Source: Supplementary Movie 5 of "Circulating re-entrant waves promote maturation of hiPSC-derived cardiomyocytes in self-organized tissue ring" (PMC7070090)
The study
The authors plate cardiomyocytes made from human induced pluripotent stem cells (line 253G1) in a low-attachment well with a PDMS pillar at its centre, so that the cells make a ring of tissue around the pillar. They study how electrical activity travels in these rings, with calcium imaging and a mathematical model, and how it relates to the state of the cells.

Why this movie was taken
It follows the activity of the rings over culture and is compared with the model's simulations. Three ring samples are shown, each in an initial state and in a later state; on-screen text names sample and state (the first reads "Initial State, Sample 1"). The cells express the calcium sensor GCaMP3 (green, brighter when calcium rises). No external stimulation is described for these samples. Fluorescence imaging in the study was at 30 frames per second; playback speed, culture ages and scale are not given for this movie. The standard pillar is 3 mm wide, but its size here is not stated.

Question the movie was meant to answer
What is the spatial and temporal pattern of calcium activity in each ring, and does it differ between the initial and later recordings?

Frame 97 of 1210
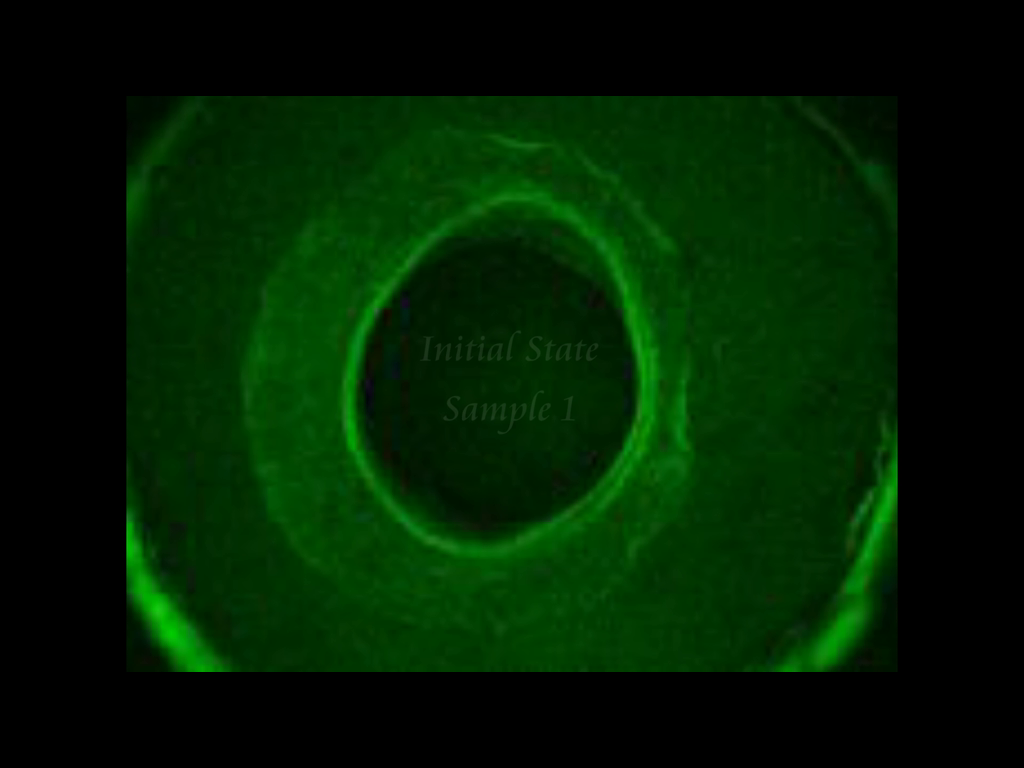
The cardiomyocytes have assembled into a closed band of tissue around the PDMS pillar, which is the dark disc at the centre; the bright arcs at the margin are probably the well wall. In human iPSC-derived heart cells, gap junctions pass depolarisation from cell to cell. Each action potential opens L-type calcium channels, triggers further release from internal stores, and makes the cell contract. GCaMP3 reports that calcium rise, so it follows the electrical wave with some lag.

These cells can also pace themselves. A pacemaker site in a ring should send out two wavefronts that meet on the far side and annihilate, because each runs into refractory tissue. If one direction is blocked, the surviving front can circulate indefinitely, provided the lap takes longer than the cells need to recover. The movie tests which pattern each unstimulated ring shows, and whether it changes with culture.

In this initial state of Sample 1 the cells still form a loose sheet, much broader on the left than on the right. The picture is fading in, so the low overall level says nothing about resting calcium. Relative to that fade, arcs of the sheet stand slightly above and below their neighbours, by a few percent, and the pattern has already shifted since the tissue first appeared. That would suit a shallow calcium wave, too faint to notice by eye. The bright inner rim is probably tissue packed against the pillar.

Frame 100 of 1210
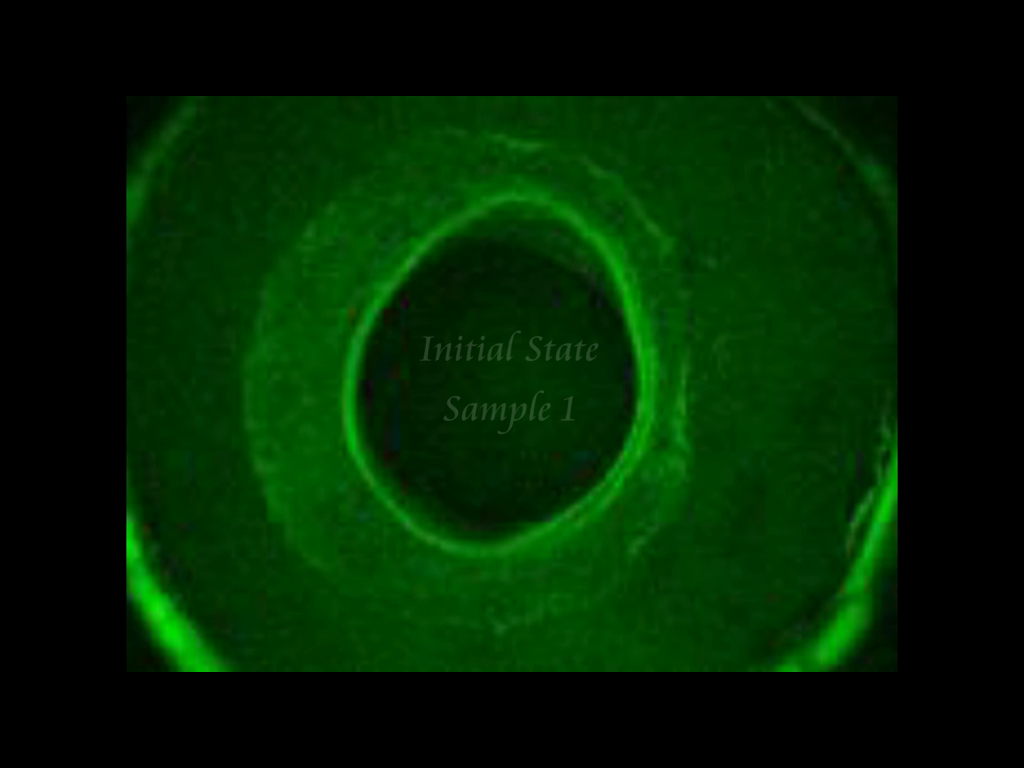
The sheet appears to brighten as a whole, but the tissue, the cell-free pillar and the surroundings gain by the same fraction, about an eighth, so the end of the video fade explains it rather than calcium entering all cells together.

Beneath that shared lift the tissue is not resting. Its faint bands of higher and lower GCaMP3 signal move on within these three frames, as a shallow travelling calcium wave should, and they do not appear in the pillar or outside the sheet. The broad sector stays brighter than the thin one throughout, which favours thicker or more strongly expressing tissue there, with the wave riding on top as a change of only a few percent.

The shallowness hides it. A beat of the whole ring would brighten the tissue far more than its surroundings, and none is seen. In control human iPSC-derived sheets paced at 0.5 to 1 Hz, conduction is about 9 to 11 cm/s [PMC7844414], so a single front could cross a millimetre-scale ring in a few frames if playback is real time; bands that shift only part of the way are moving more slowly than that.

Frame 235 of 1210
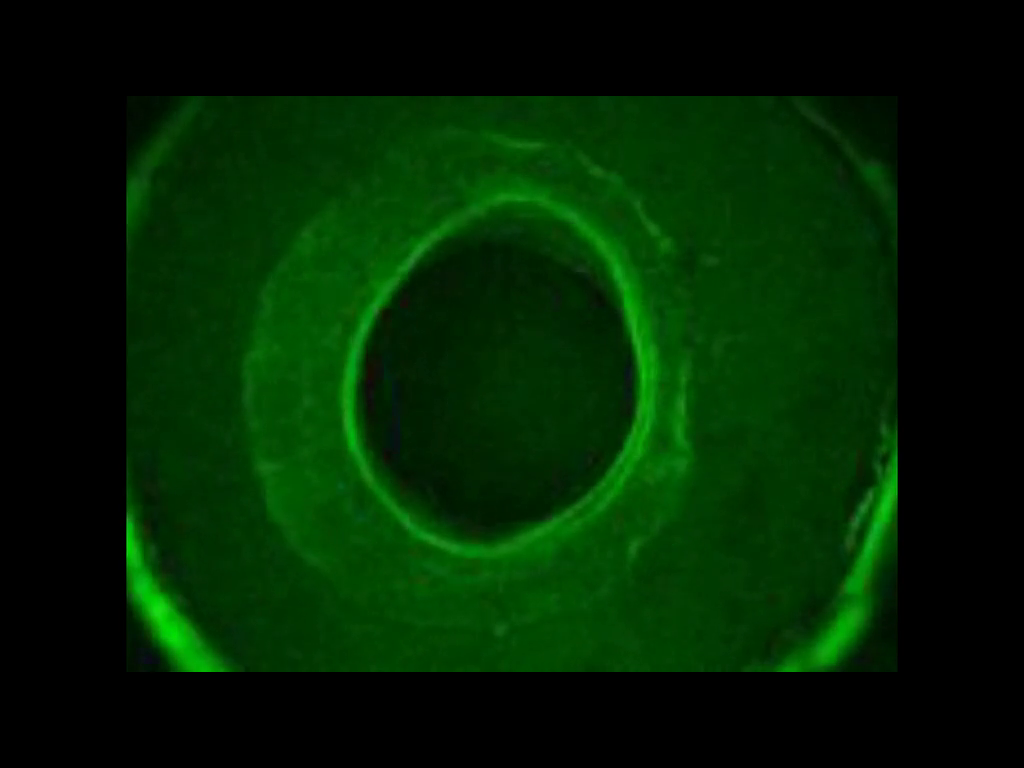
The Sample 1 sheet fires continuously: calcium waves cross it about every 10.5 frames, nearly three per second if playback is real time. GCaMP3 signal swings by only about 6 to 8% over most of the tissue, and less on the thin upper right flank, so it is easily missed, but the pillar and the area outside the sheet do not share it. About a dozen cycles pass, so the picture is neither held still nor resting between beats.

The fronts start in the lower left. One train climbs the broad left sector; the other runs along the bottom and up the thin right flank, and they meet near the top, where each presumably enters tissue the other has just made refractory. Within the lower-left sheet lies a point around which every phase of the cycle occurs while the oscillation itself nearly vanishes, and it stays in place. That is the signature of a rotor, a wave curling round its own tip, so re-entry explains the rate better than a pacemaker, though a fast focus beside a wavebreak is not excluded. Rotors arise spontaneously in sparsely plated human iPSC-derived sheets [PMC10949974].

If the pillar is 3 mm wide, the fronts move at roughly 0.7 cm/s. Such slow conduction shortens the wavelength enough for a circuit to fit inside the sheet. No contraction is evident by eye.

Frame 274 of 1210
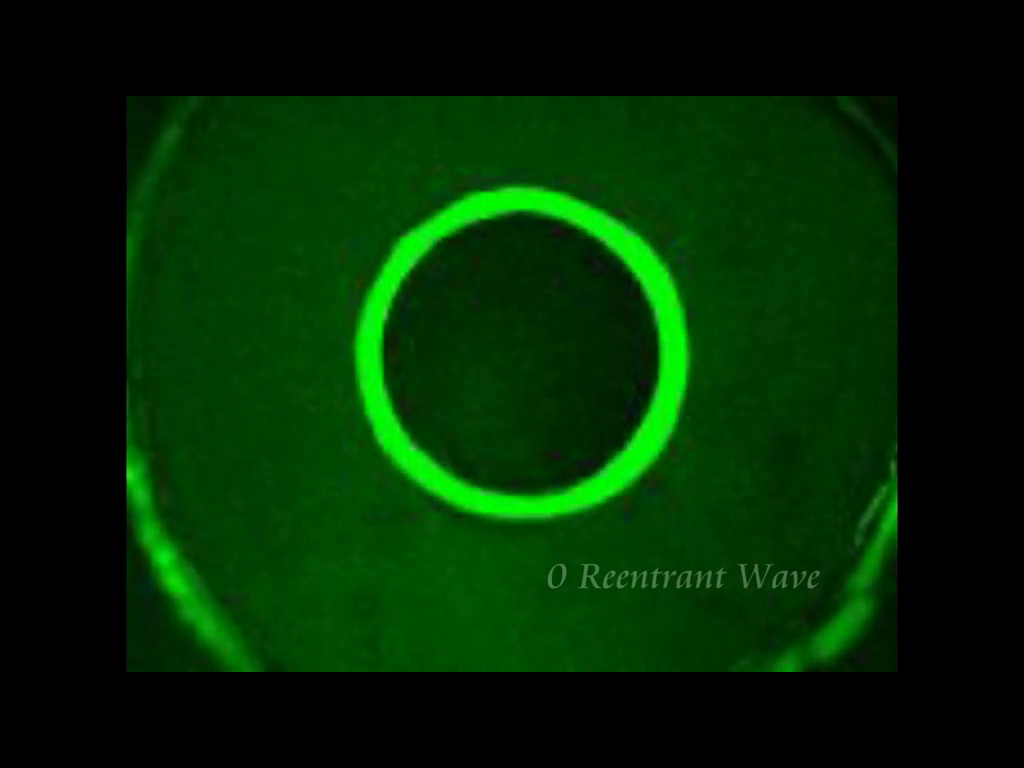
The cardiomyocytes now form a narrow, even ring hugging the pillar, and the whole ring fires a calcium transient. This is a new recording, not a change over seconds; matching marks on the well wall suggest the same well, so probably Sample 1's later state. Over culture, cells probably pulled the loose sheet inward through actomyosin tension and beating, packing it more thickly. That would help explain the brighter resting signal, though sensor expression could also differ.

The rapid wave train is gone. GCaMP3 signal stays level for about 15 frames, longer than one full cycle of the initial rhythm, and then jumps all around the ring while pillar and surroundings barely change. The top and right flank rise first and the lower left last, about two to three frames later. Two fronts therefore probably spread from a pacemaker near the upper ring, down both flanks, and annihilate on the far side, which agrees with the caption's count of zero re-entrant waves. With the broad sheet drawn into one narrow path, the rotor of the earlier recording has no obvious place left to turn, but how it ended is not shown.

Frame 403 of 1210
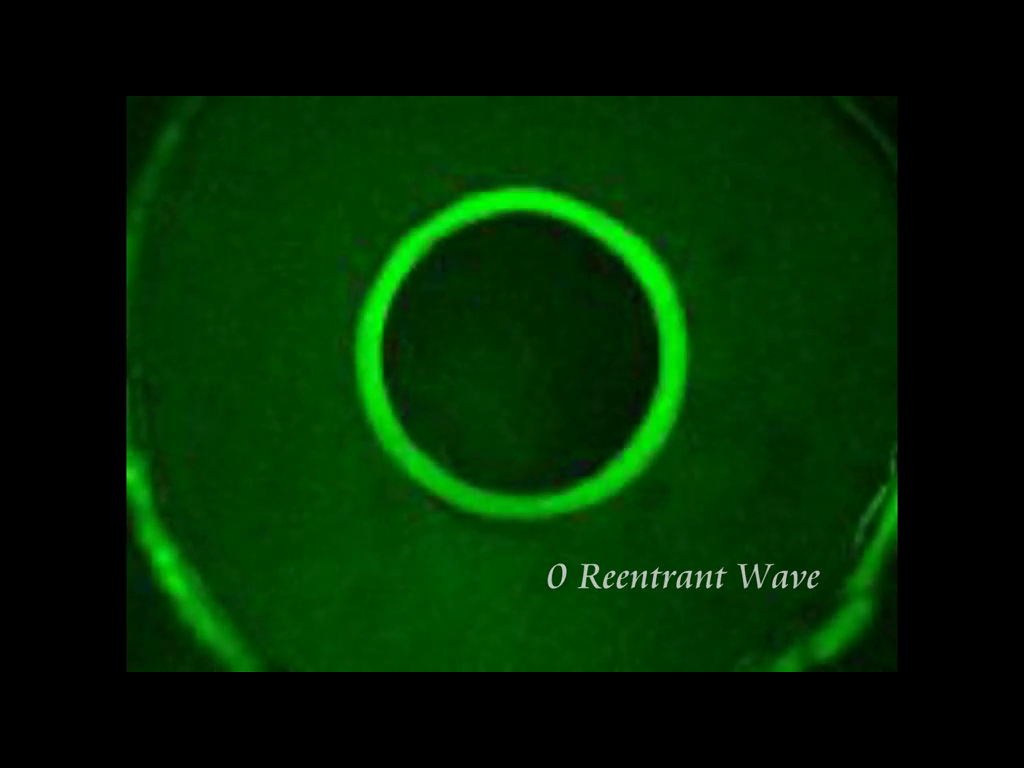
The ring completes one beat, rests, and begins another, as expected of slow spontaneous pacing rather than re-entry. GCaMP3 signal falls around the whole ring, most of it within about 21 frames, then drifts down to a low plateau. The cells are probably clearing calcium through SERCA into internal stores and out via sodium-calcium exchange, with slow sensor unbinding stretching the tail.

The plateau matters: a circulating wave would keep re-exciting tissue, yet no arc relights until the end of the interval.

Now calcium is high again at the top and along the right flank, intermediate on the left, and still low at the bottom and lower left. This repeats the order of the first beat, so the same region near the upper ring probably leads again, with two fronts spreading toward the opposite side.

The beats lie roughly 130 frames apart, about 4.3 seconds if real time, more than twelve times the cycle of the waves in this sample's initial recording. The tissue has changed from continuous rapid re-excitation to a slow pacemaker rhythm.

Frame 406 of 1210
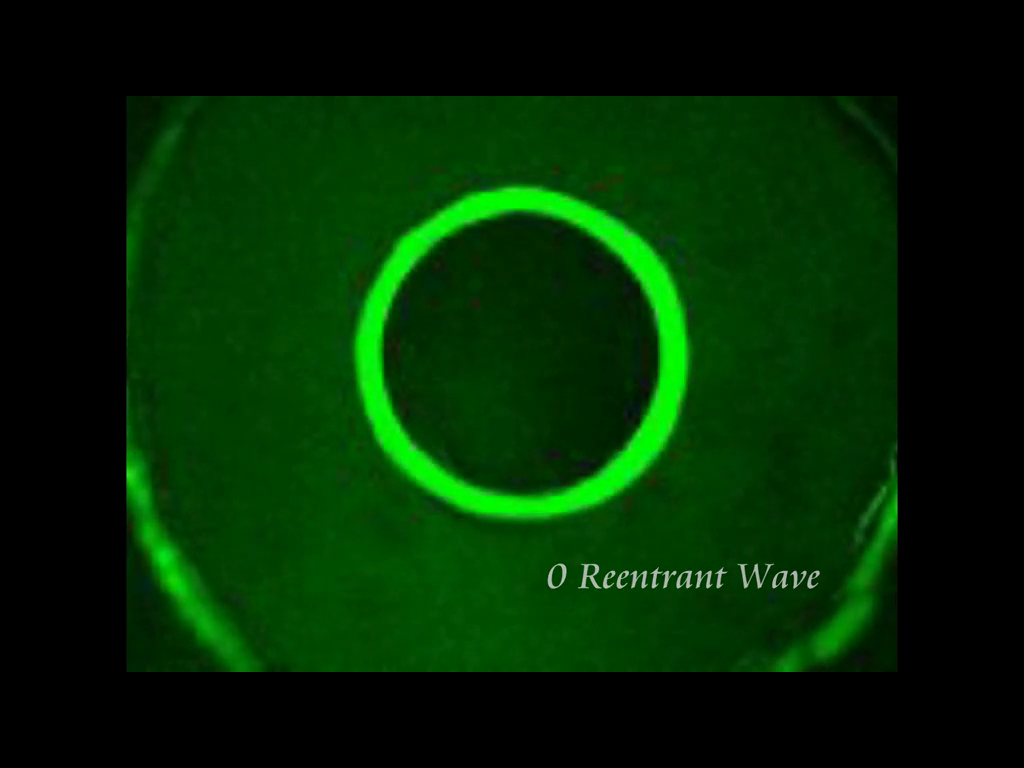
The beat finishes spreading: the lower arc, the last tissue still low, catches up within about two frames, and the whole ring then sits at high calcium. Because the top stays high while the bottom fills, and the delay had deepened down both flanks, this strengthens the reading of two fronts leaving a pacemaker near the upper ring and meeting near the bottom. There each front would probably run into cells the other had just made refractory, so both die. A locally slower calcium rise at the bottom remains possible, since no sharp front is resolved.

If playback is real time and the pillar is 3 mm wide, each front covers roughly 5 mm in perhaps a tenth of a second, around 5 cm/s, plausible for iPSC-derived tissue coupled by gap junctions. With calcium high everywhere, no recovered arc is visible for a wave to re-enter, though GCaMP3 outlasts electrical refractoriness. The signal looks clipped, so regional peak heights cannot be compared.

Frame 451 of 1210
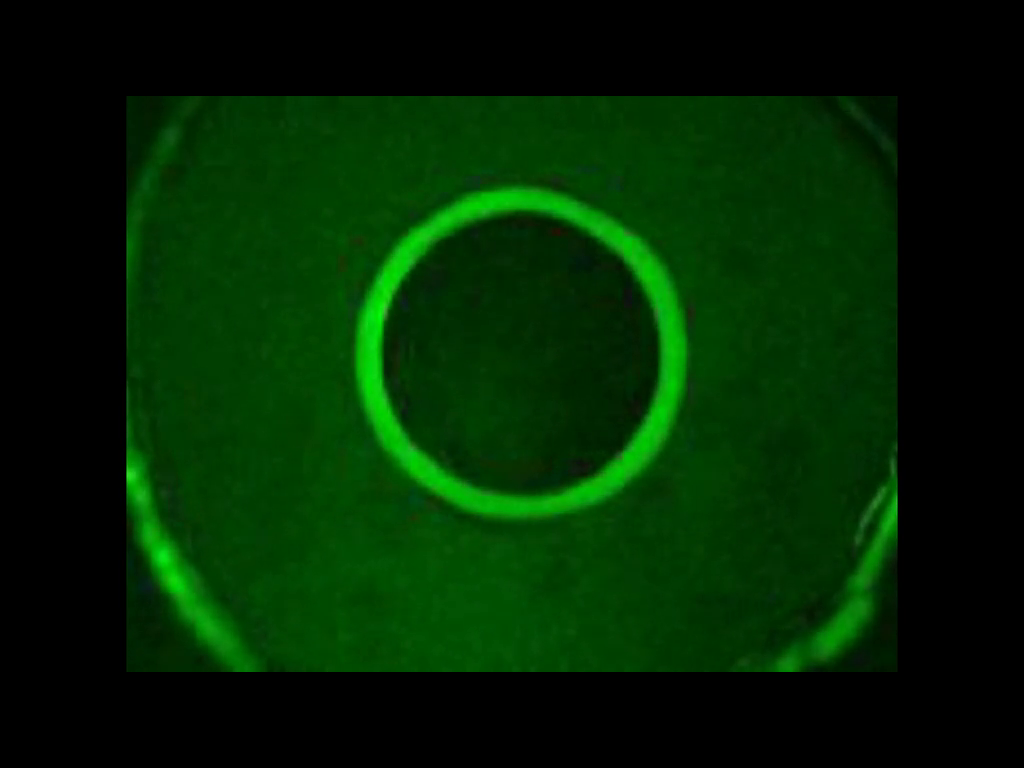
The cardiomyocytes now relax from the second beat, and nothing re-excites them, so the wave has ended with its single passage. Calcium stays high for at least seven frames after the ring filled, then drops steeply around the whole band over the next 15 or so, and from there barely declines. The steep phase probably reflects SERCA refilling the stores, with sodium-calcium exchange and slow GCaMP3 unbinding shaping the tail, as in the first beat.

The fall is a stronger test than the peak was. Each front took about three frames to cover half the ring, so a surviving front, even if slowed by incompletely recovered tissue, should have lapped the ring and re-excited it well within this interval. Instead, every arc falls and none relights for about 30 frames, consistent with annihilating fronts and the caption's zero count.

The left flank ends slightly brighter than the top and right. It was also brighter at rest before the beat, so it probably holds more tissue or sensor rather than clearing calcium more slowly.

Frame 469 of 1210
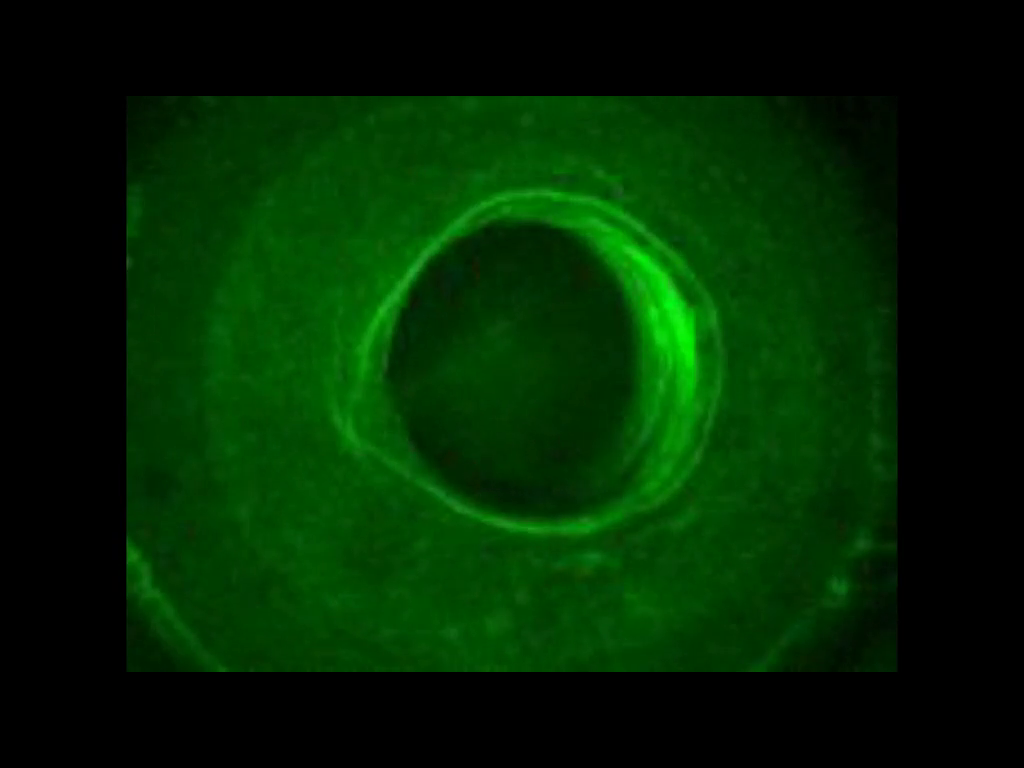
The cardiomyocytes here belong to a new recording, probably Sample 2 in its initial state, since the tissue again looks loose and uneven rather than compacted. Cells have piled up on the right flank in strands running along the ring, and a thin dense band runs straight from a sharp corner at the lower left, probably held taut between an adhesion and the pillar by the cells' own tension. Around these dense parts lies a broad, fainter sheet of cells that completes the ring.

The overall brightening is a video fade-in, shared by pillar and surroundings, and the right flank leads throughout, as expected of thicker tissue. Allowing for the fade, the sheet is already active: sectors of slightly raised and lowered GCaMP3 signal alternate around it and shift within these few frames, as calcium waves of a few percent would. The direction cannot be trusted from so short a glimpse.

The geometry could matter. In other cardiac tissue, a front leaving a thin strand for a thick mass may fail because the larger mass drains its current, while the reverse direction conducts. Such one-way block could let a wave circulate.

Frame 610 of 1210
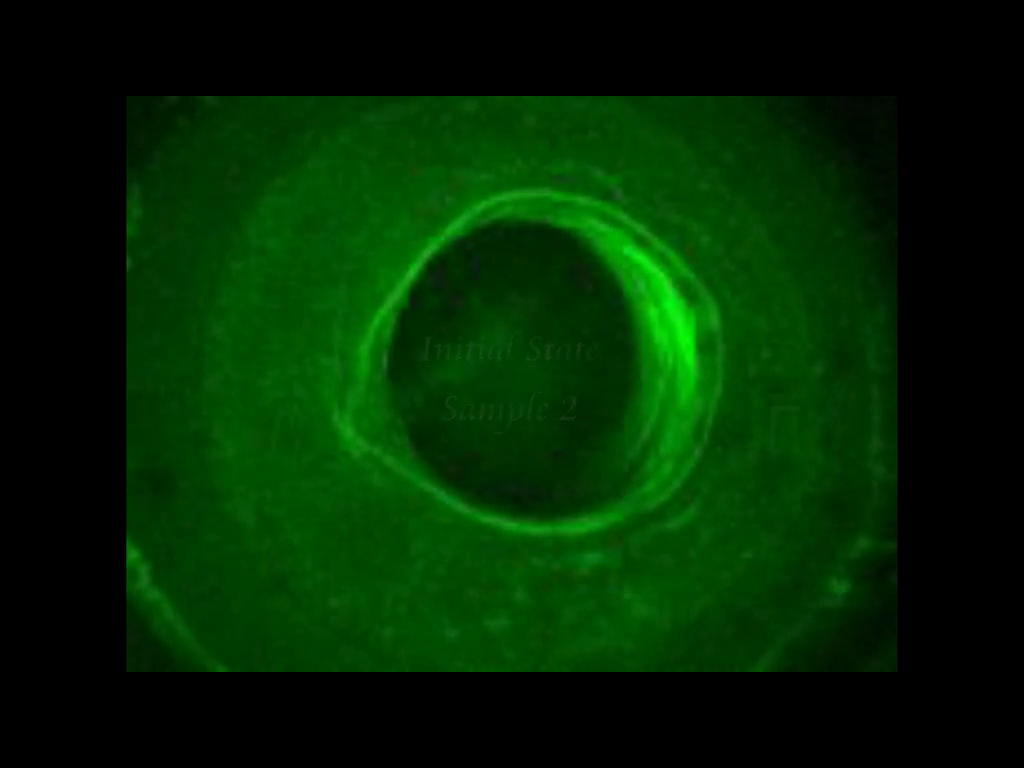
The Sample 2 tissue, now confirmed by its caption as the initial state, is crossed continuously by re-entrant calcium waves. GCaMP3 signal swings by only about 5 to 6%, every 10.4 frames, or close to three times a second if playback is real time, but it does so across the whole broad sheet and not in the pillar or beyond the tissue. Around 13 cycles pass, so the picture is not held still. The steady lead of the right flank remains best explained by piled-up tissue or more sensor.

The fronts travel clockwise, up the left, over the top and down the right. Close to the pillar three wavelengths fit into one circuit, so three waves share the path and each needs about 31 frames per lap; farther out about two fit. The mismatch reflects wavebreaks in the lower-left sheet, where fronts end freely.

The taut lower-left band does not block. Tissue along the bottom and lower left near the pillar fires almost together, perhaps because aligned, densely packed cells conduct fast there. Elsewhere, if the pillar is 3 mm wide, fronts advance at only about 0.8 cm/s, slow enough for several to fit. The cells visibly hold their shape, so any twitch is small.

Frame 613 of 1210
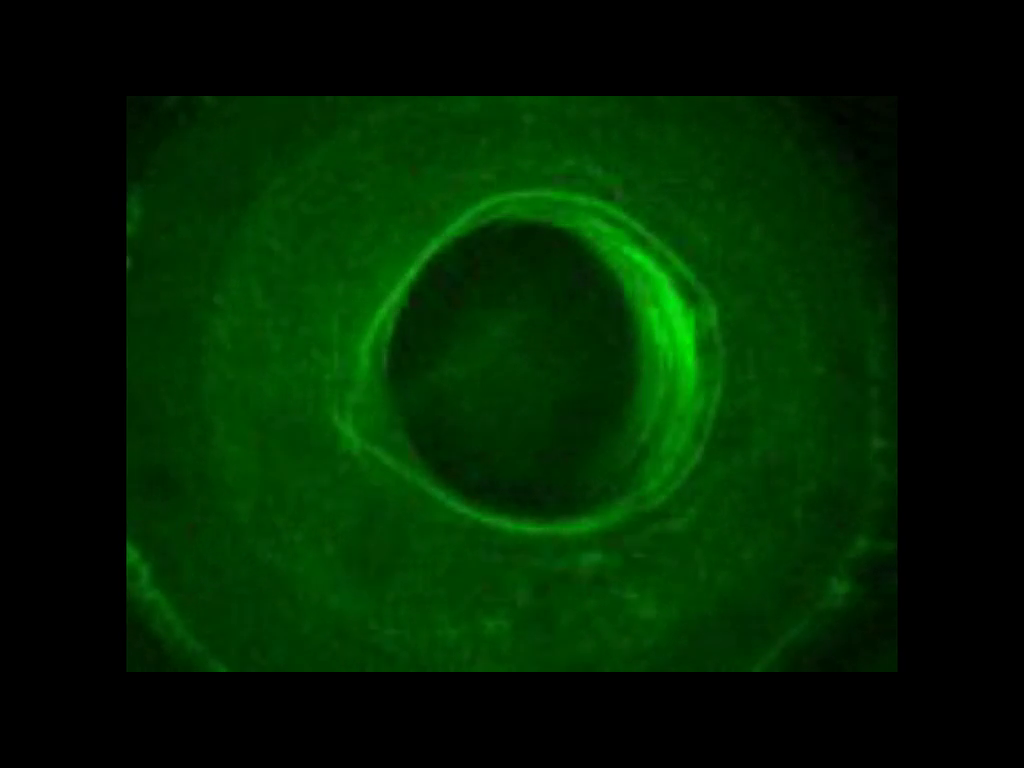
The Sample 2 tissue keeps conducting its clockwise waves as the clip begins to fade. GCaMP3 signal on the thick right flank slips, but the cell-free pillar and the surroundings dim by the same fraction, about a tenth, so the video fade explains the drop rather than cells clearing calcium together. Once that shared loss is allowed for, the shallow bands of higher and lower calcium have simply moved on by about a third of a cycle.

The strands on the right flank and the taut lower-left corner hold their positions, so contraction is not evident. The right flank also keeps its lead as everything dims, which again suggests thicker tissue or more sensor there.

Three frames, about a tenth of a second if real time, add little else. The re-entrant train is still running when the recording ends, so its fate is not shown.

